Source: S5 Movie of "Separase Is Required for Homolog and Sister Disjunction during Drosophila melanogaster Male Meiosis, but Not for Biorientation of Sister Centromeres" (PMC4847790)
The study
The authors deplete subunits of the separase complex (separase is a protease that cleaves cohesin) specifically in Drosophila melanogaster spermatocytes. With fixed testis preparations and live imaging, they test what separase does in the two meiotic divisions. In these males, homologous chromosomes are held in pairs (bivalents) by an alternative system, without meiotic recombination.

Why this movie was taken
It is the control, without depletion, for a matching movie of spermatocytes depleted of the separase complex subunit THR. Cells from dissected testes are filmed around meiosis I. Cid-EGFP (green) marks centromeres; His2Av-mRFP (a red fluorescent histone, shown in magenta) marks chromatin. Single panel, spinning disc confocal; stacks of 30 planes spaced 1 µm, one stack per minute. The caption says the movie starts at nuclear envelope breakdown; the printed clock runs from 0 to 88 min. Scale bar 5 µm. The paper does not say which cell in the field to follow.

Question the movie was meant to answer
How do the centromeres and chromatin of a control spermatocyte behave over time during the first meiotic division?

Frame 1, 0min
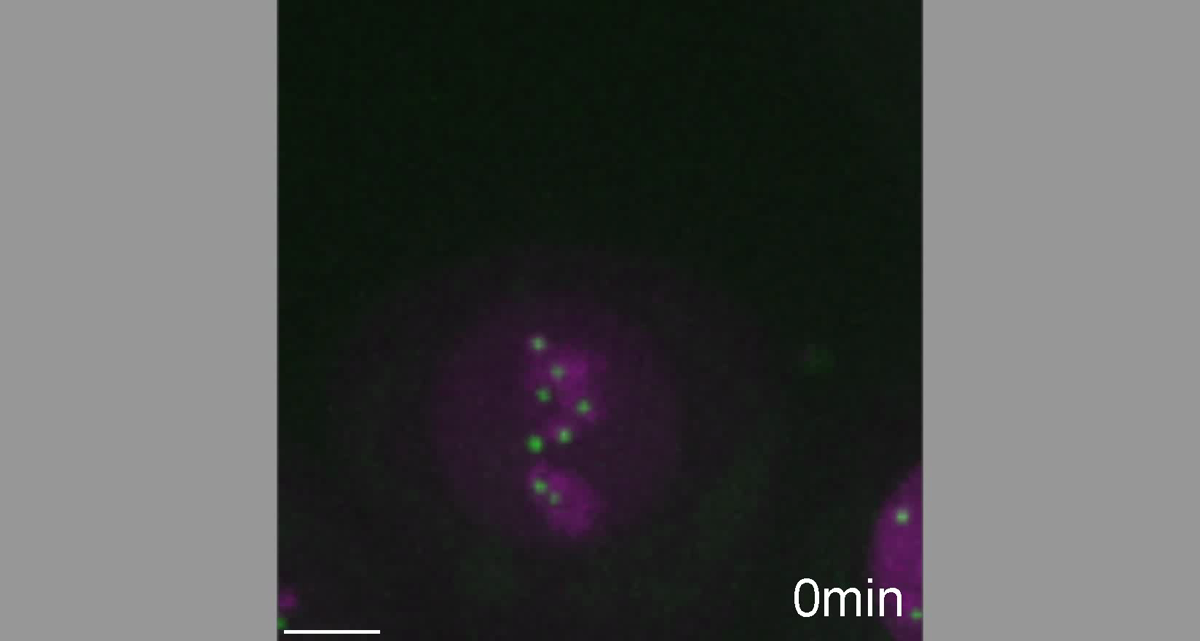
This is a primary spermatocyte entering meiosis I, with four homolog pairs (X–Y, 2, 3 and 4) to divide between two cells. Each homolog consists of two sister chromatids held by cohesion. Fly males lack crossovers, so an alternative conjunction system joins the homologs into bivalents. Normally, sister kinetochores act as one unit and attach to the same pole, while homologs attach to opposite poles. At anaphase I homologs part, but sister centromeres stay together until meiosis II. The experiment asks which of these separations need separase; this undepleted cell sets the normal timing and pattern against which THR depletion will be judged.

The cell is at the start of division, with chromosomes condensing but not yet congressed. I count eight Cid-EGFP foci, the number expected if each homolog's two sister centromeres are tightly joined and homologous centromeres lie apart. His2Av marks at least two soft-edged chromatin masses, still separate territories. Foci with little chromatin around them may belong to the tiny fourth chromosomes or to the Y, which carries very little His2Av (PMC5957430); the brightest focus, on the weakest chromatin, fits the Y, because Cid-EGFP is also highest there. A faint His2Av haze still fills a round, nucleus-sized zone about 13 µm wide, so the nuclear contents have not fully mixed with the cytoplasm, consistent with envelope breakdown only beginning. No spindle is labelled, so attachment must be inferred from centromere movement.

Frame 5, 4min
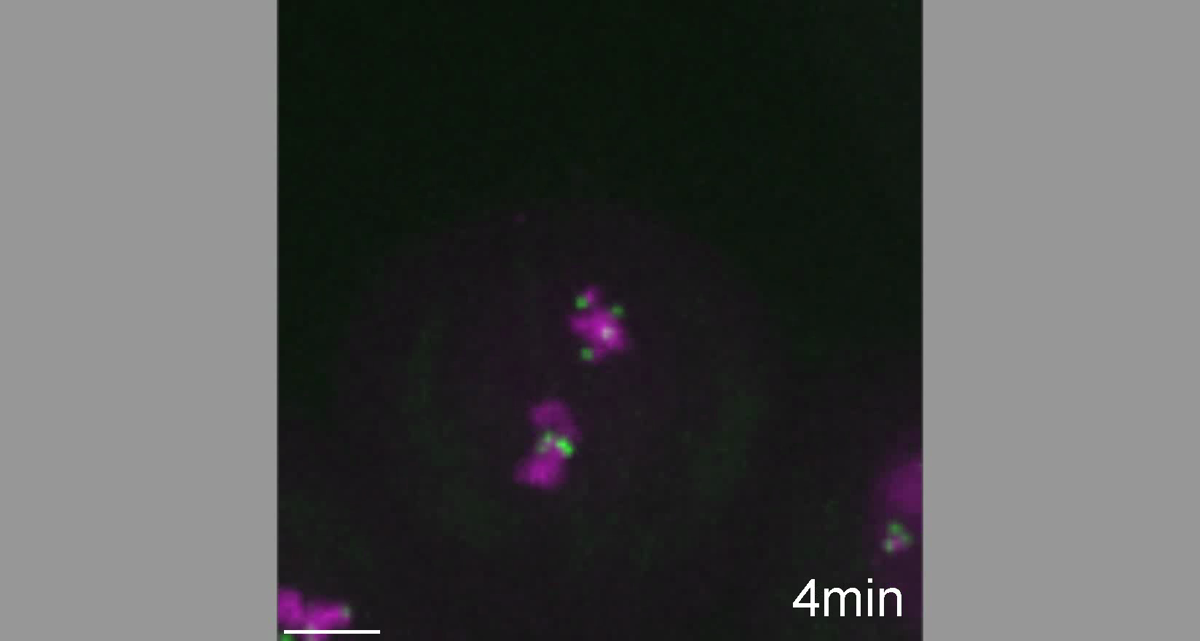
The spermatocyte passes from envelope breakdown into prometaphase: its nuclear contents mix with the cytoplasm while the bivalents compact and start to move. The His2Av haze drops sharply within the first minute and is nearly gone by 3 min, as expected if free histone escapes through a permeable envelope. Chromatin sharpens into three masses, most likely the three large bivalents (X–Y, 2 and 3). The middle mass is the dimmest and carries the brightest, most chromatin-poor centromere, so it is probably X–Y: the Y has little His2Av and extra Cid-EGFP (PMC5957430). Two close foci with very little chromatin, beside the upper mass at 2 min, could be the fourth-chromosome pair.

Between 2 and 4 min the middle bivalent approaches the lower one, and about four centromeres gather between them, while the upper group shifts away. In other films of these cells, microtubules entered the nuclear space only 3–5 min after breakdown and kinetochore jumps began at about 5 min (PMC5957430). These early shifts may therefore reflect spindle assembly around the chromosomes as much as first captures. No bivalent yet shows its homologous centromeres stretched apart along a shared axis, so stable biorientation is unlikely, though projection could hide some of it. Sister centromeres still appear as single foci, with no sign of splitting.

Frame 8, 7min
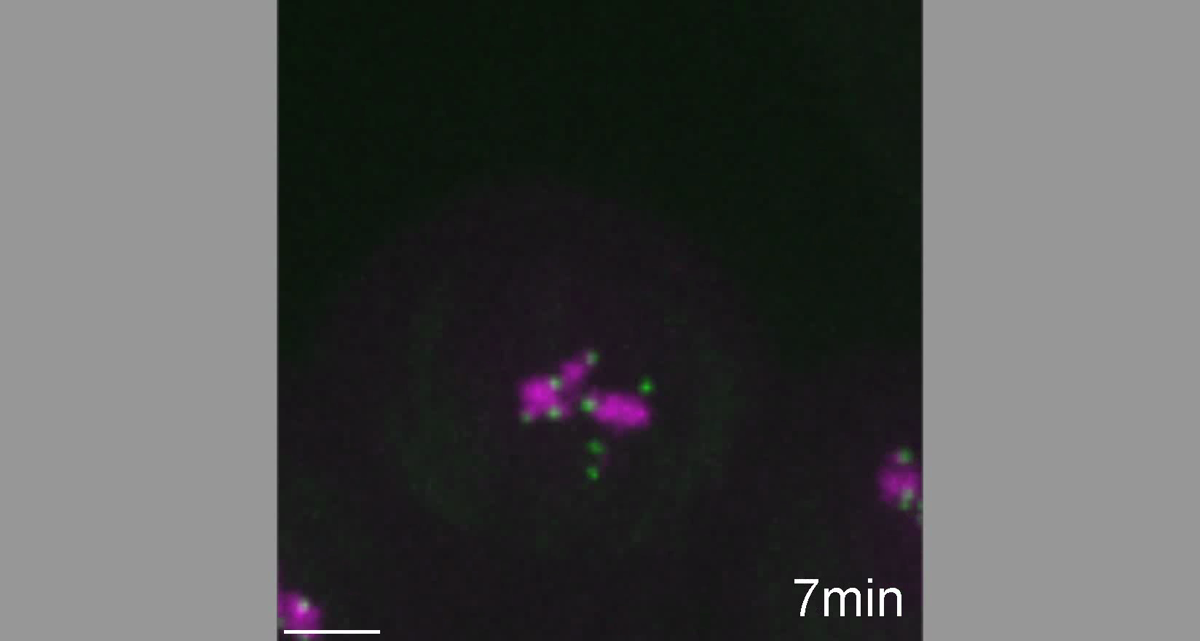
The spermatocyte is still in prometaphase, and its bivalents now gather toward a common region, probably as kinetochores gain and lose microtubule attachments. Chromatin spread over roughly 10 µm at 4 min fits within about 7 µm by 7 min. Movement is uneven: the middle bivalent bends into a hook with a centromere near one end at 5 min and is compact again at 6 min, as expected if a pull on it was not sustained. The largest rearrangement follows within the last minute, while the cell outline stays put, so the chromosomes are moving inside the cell.

By 7 min one large bivalent is elongated, with a centromere near each end about 3 µm apart, the first hint of homologs being pulled oppositely; one time point cannot establish stable biorientation. Two foci with almost no chromatin lie apart from the larger bivalents and are probably the fourth-chromosome pair. Eight foci can be counted, so sister centromeres remain joined.

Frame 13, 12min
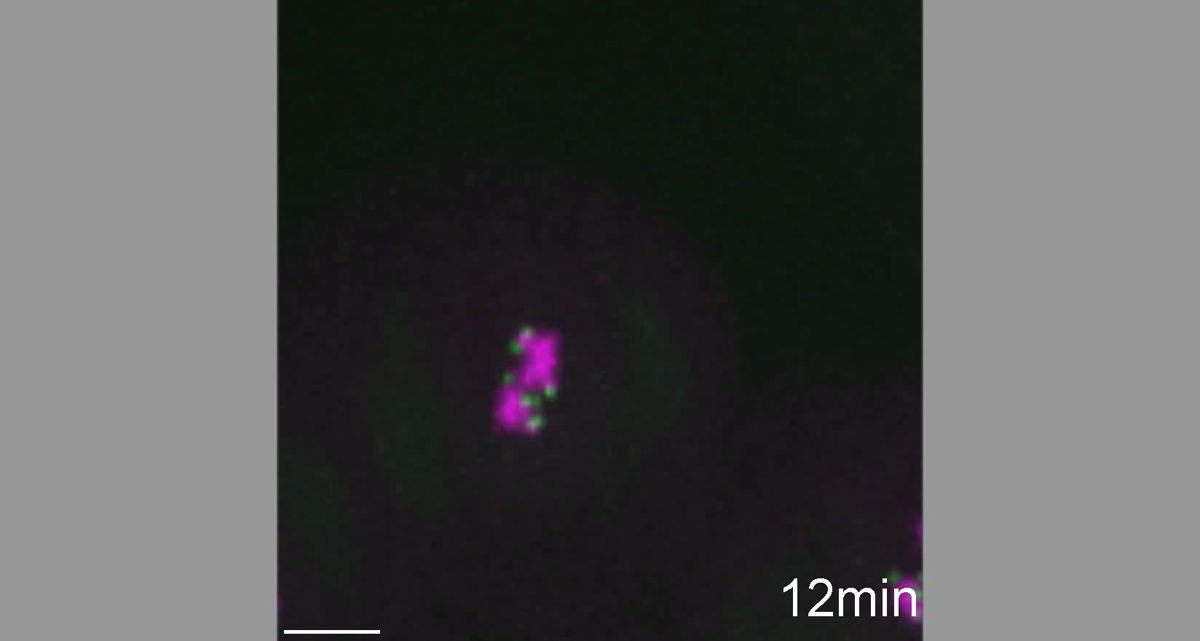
The bivalents are still in prometaphase but now congress into one compact group, probably as kinetochores trade unstable attachments for a better balance of pulls from both poles. The gathering is not smooth. At 8 min the chromatin is in two well-separated clusters; a minute later three large bivalents can be told apart; by 10–11 min they touch, and by 12 min they form a column about 6 by 3 µm.

The elongated bivalent of 7 min probably keeps a centromere near each end at 8–9 min, 3–4 µm apart, but its axis has swung by more than half a right angle. It may be under tension, yet its orientation is not settled. The likely fourth-chromosome pair, two foci almost without chromatin, wanders around the larger bivalents, its spacing varying from under 1 to nearly 2 µm.

The column is probably not yet a metaphase plate. Its centromeres do not form two opposed sets, and its long axis runs parallel to faint bands on either side of it. These are probably mitochondria, which in fly spermatocytes lie along the outside of the spindle (PMC8870657), so the column would lie along the spindle rather than across it. With about seven foci resolvable, sister centromeres show no sign of parting.

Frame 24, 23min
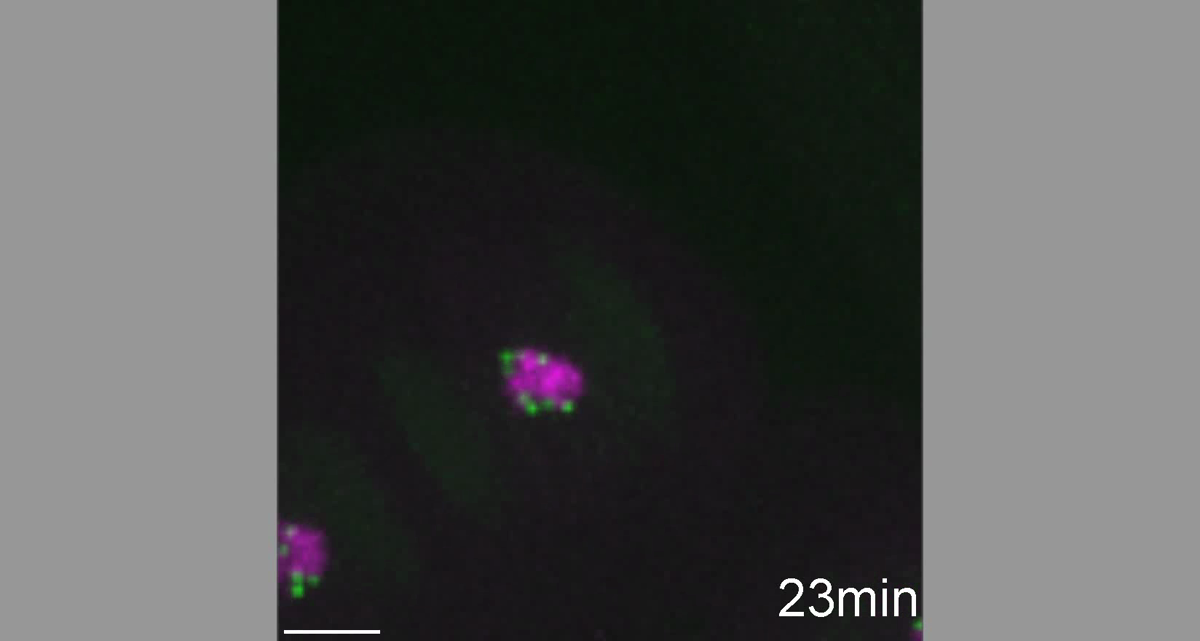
The spermatocyte has reached a metaphase I-like state: its bivalents now share one plate, with homologous centromeres apparently facing opposite poles. Until 16 min the chromatin still forms two joined masses with centromeres scattered along them. Within the next minute it draws together into one rounded group, shortening from about 6 to 4.5 µm. From 19–20 min the Cid-EGFP foci fall into two opposing groups with His2Av chromatin between them, and at 22–23 min the two faces lie about 2.6 µm apart. At 23 min I count four foci per face, as expected if all four bivalents are bioriented and sister centromeres still act as single units. The conjunction system and cohesion probably resist the poleward pull.

The faint flanking bands run roughly along this centromere axis, as expected of mitochondria lining the spindle (PMC8870657); their signal is probably autofluorescence, which others report for mitochondria in these cells (PMC5957430). The rearrangement therefore turns a column lying along the spindle into a plate across it. No homologs have parted, so anaphase I has not begun.

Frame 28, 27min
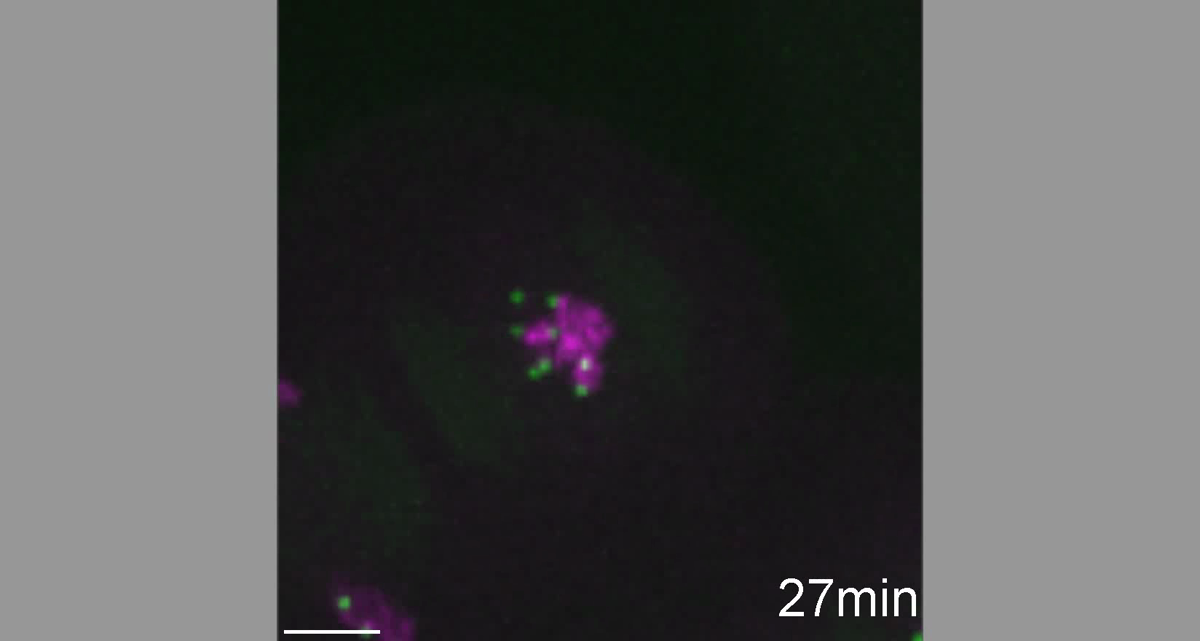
The spermatocyte enters anaphase I: homologous centromeres start moving toward opposite poles. The trigger is not labelled here, but other work ties homolog separation in these cells to separase cleaving the conjunction protein UNO (PMC7529252). Through 25 min the bivalents stay in a compact plate. At 26 min the chromatin broadens and a cleft appears in it, while the spread of the centromeres along the division axis is still the same as at 23 min, just under 4 µm. By 27 min that spread reaches nearly 6 µm. The average gap between the two faces grows less, from about 2.6 to 3.3 µm, so some homologs lead and others have hardly moved. The His2Av chromatin still forms one connected mass, as expected when kinetochores pull and arms trail, so homologs are not yet fully separated.

Eight foci remain, four per side, supporting the biorientation inferred earlier and showing sister centromeres still joined. The outermost foci on one side have little chromatin, as the fourth and sex chromosomes would.

A neighbouring spermatocyte, perhaps from the same cyst, loosens its plate at 25 min and has two separate chromatin sets by 26 min. This makes a mere metaphase stretch less likely here.

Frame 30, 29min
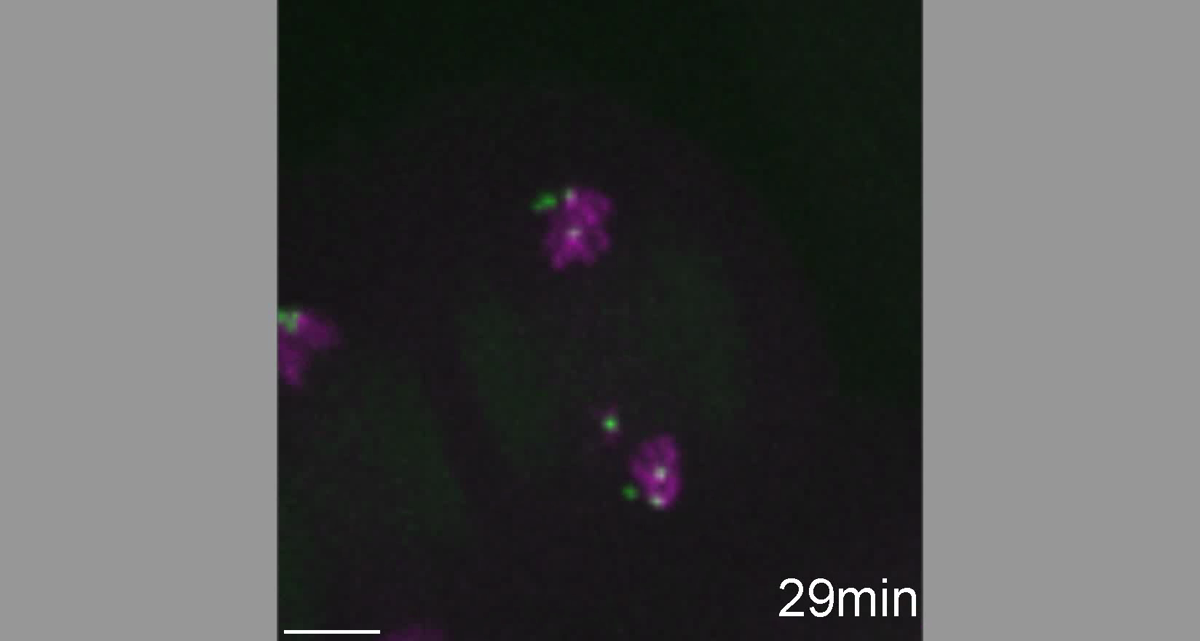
The spermatocyte completes the separation of its homologs, confirming anaphase I: the links within its bivalents have given way, and sister chromatids travel together to one pole. By 28 min the His2Av chromatin has parted into two sets about 7.5 µm apart. A minute later they are about 13 µm apart, so the poleward movement is rapid. The sets separate along the faint flanking bands, which supports their lining the spindle.

One centromere with a faint chromatin halo lies between the sets at 28 min. It then follows the lower set but still trails it by about 3.5 µm. This is most likely the Y chromosome: its Cid-EGFP focus is about twice as bright as the others while its chromatin is weak, and others report both features for the Y (PMC5957430). They also find that X and Y separate slightly after the autosomes (PMC7529252), so the lag looks like a normal late release rather than failed attachment. Counting it, I see four foci per set, as expected for 4:4 homolog segregation with sister centromeres still joined. Each set carries two chromatin-poor centromeres, which would be one fourth chromosome and one sex chromosome.

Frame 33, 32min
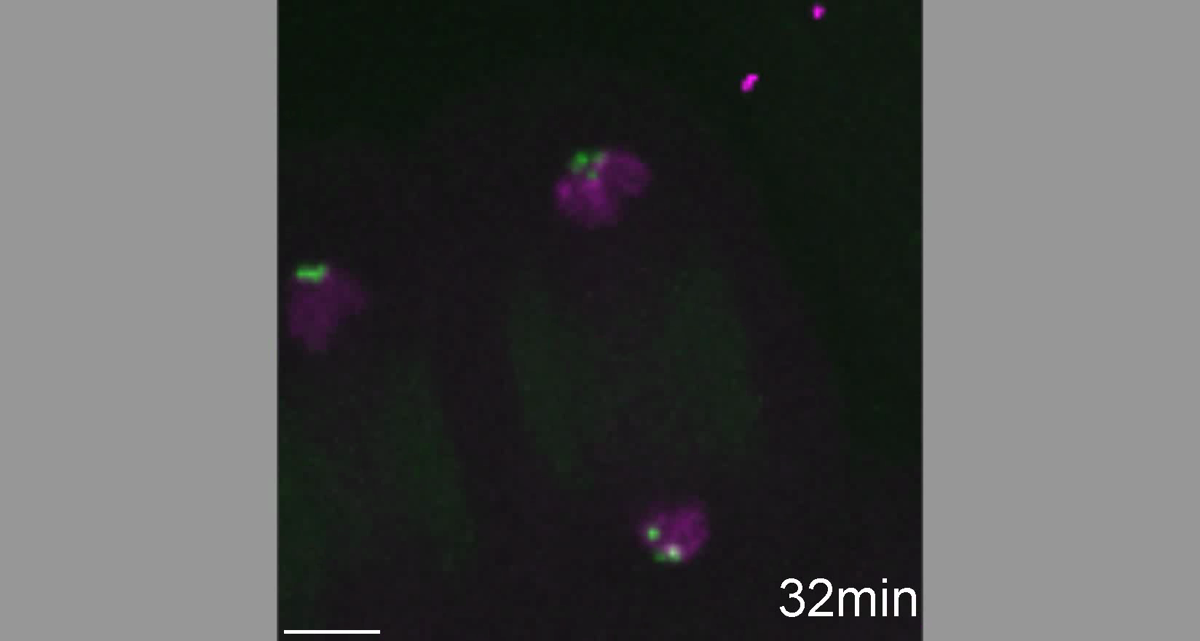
The spermatocyte moves from late anaphase I toward telophase: its two homolog sets approach the poles and begin to lose their compact chromosome form. Their separation grows from about 13 to 18–19 µm, with successive minutes adding roughly 3, 1.5 and 1 µm, so the movement is slowing. Spindle elongation may contribute, but without labelled poles it cannot be told apart from chromosome-to-pole movement.

The lagging centromere reaches the edge of the lower set by 30 min and stays with it. Its fast recovery supports a late but functional attachment, and completes the apparent 4:4 segregation.

Centromeres gather on the poleward face of each set while His2Av chromatin becomes rounder, softer and dimmer, probably as decondensation starts; the neighbouring spermatocyte does the same. Crowding leaves only three or four foci resolvable per set, with no sign of sister splitting. The flanking bands persist between the sets, perhaps slightly closer together, but no cleavage furrow is clear yet.

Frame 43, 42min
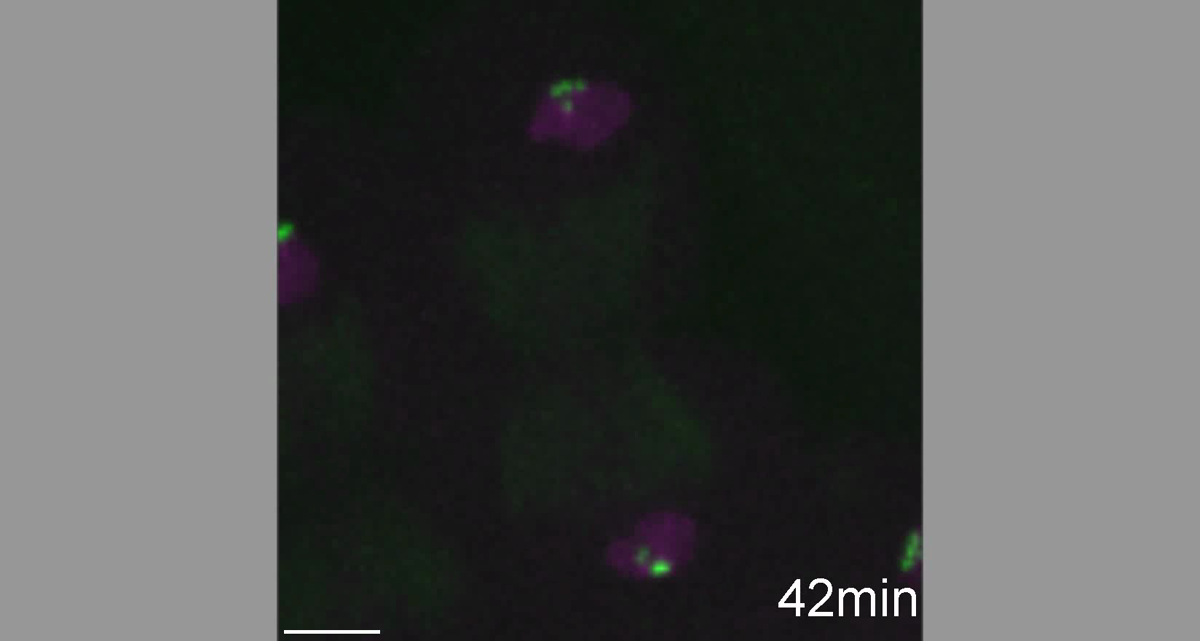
The spermatocyte is in telophase I and divides its cytoplasm between two future secondary spermatocytes. The two homolog sets move from about 19 to 23 µm apart by 39 min, then stop, so poleward travel and any spindle elongation are essentially over. The cell outline begins to indent between them at about 36–37 min, on the side facing away from the neighbours, and the cleft deepens until the two halves bulge as separate rounded bodies by 42 min. The flanking bands first fill in between the sets, narrow at mid-length by 39–40 min, and form two masses joined only by a narrow waist by 42 min. Together these changes show a furrow ingressing, as expected of an actomyosin ring pinching the spindle midzone and partitioning the mitochondria. A gap between the daughters' mitochondrial signals has been used to mark full constriction (PMC5957430), and this cell is close to it. In fly testes ring canals normally keep sister cells connected. The neighbouring spermatocyte's bands divide similarly.

His2Av becomes smoother and dimmer, consistent with further decondensation and probably nuclear envelope reassembly. Centromeres remain clustered near the poleward face: about four foci resolve in the upper set, but only two or three in the crowded lower one. Sister centromeres show no visible separation.

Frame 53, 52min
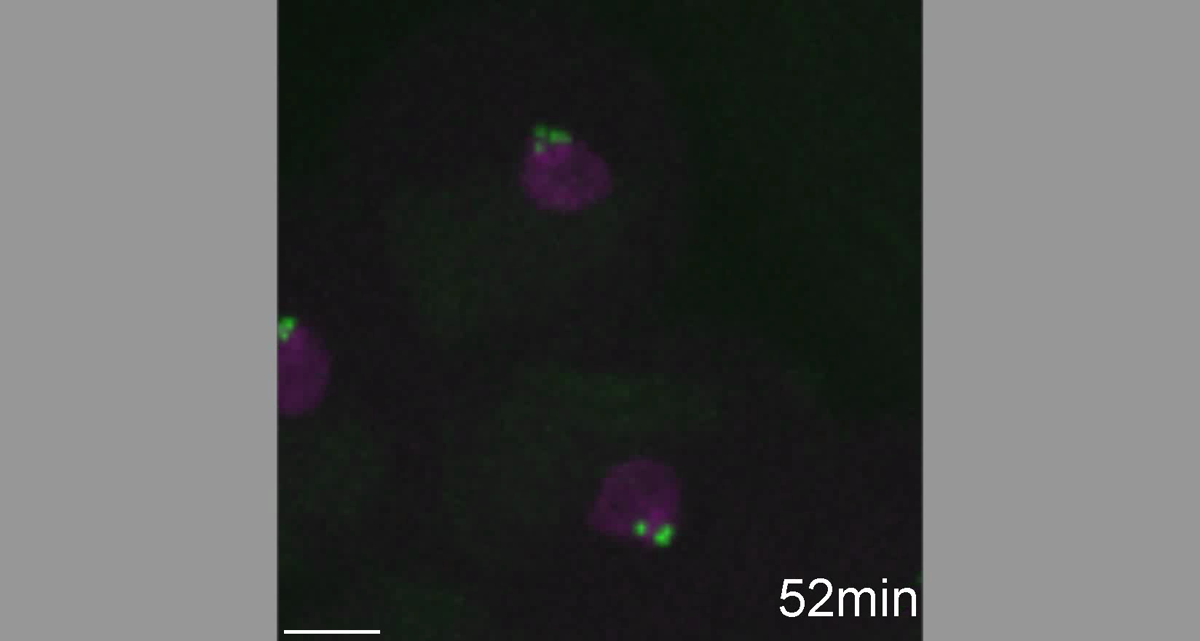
The two daughter cells, now secondary spermatocytes in all but possibly their final closure, enter the short interkinesis between meiotic divisions. Their nuclei stay near the old poles until about 45 min, then move back toward each other, from about 22 to nearly 18 µm apart. Because they move in opposite directions, this is not field drift. As the spindle breaks down, each nucleus is probably being re-centred in its rounding daughter; the neighbouring nucleus also moves away from its centromere-bearing side. The presumed mitochondrial masses lose their pinched, banded form and spread, consistent with spindle loss.

The chromatin becomes less elongated, although still slightly tapered, and His2Av fills it smoothly, suggesting that envelopes are re-forming around it, although none is labelled. Centromeres keep their polar clustering at one edge of the chromatin, perhaps tethered near the centrosome. The upper nucleus still shows four Cid-EGFP foci and the lower two or three, some probably overlapping. Sister centromeres therefore show no sign of separating after anaphase I, as expected if pericentromeric cohesion persists.

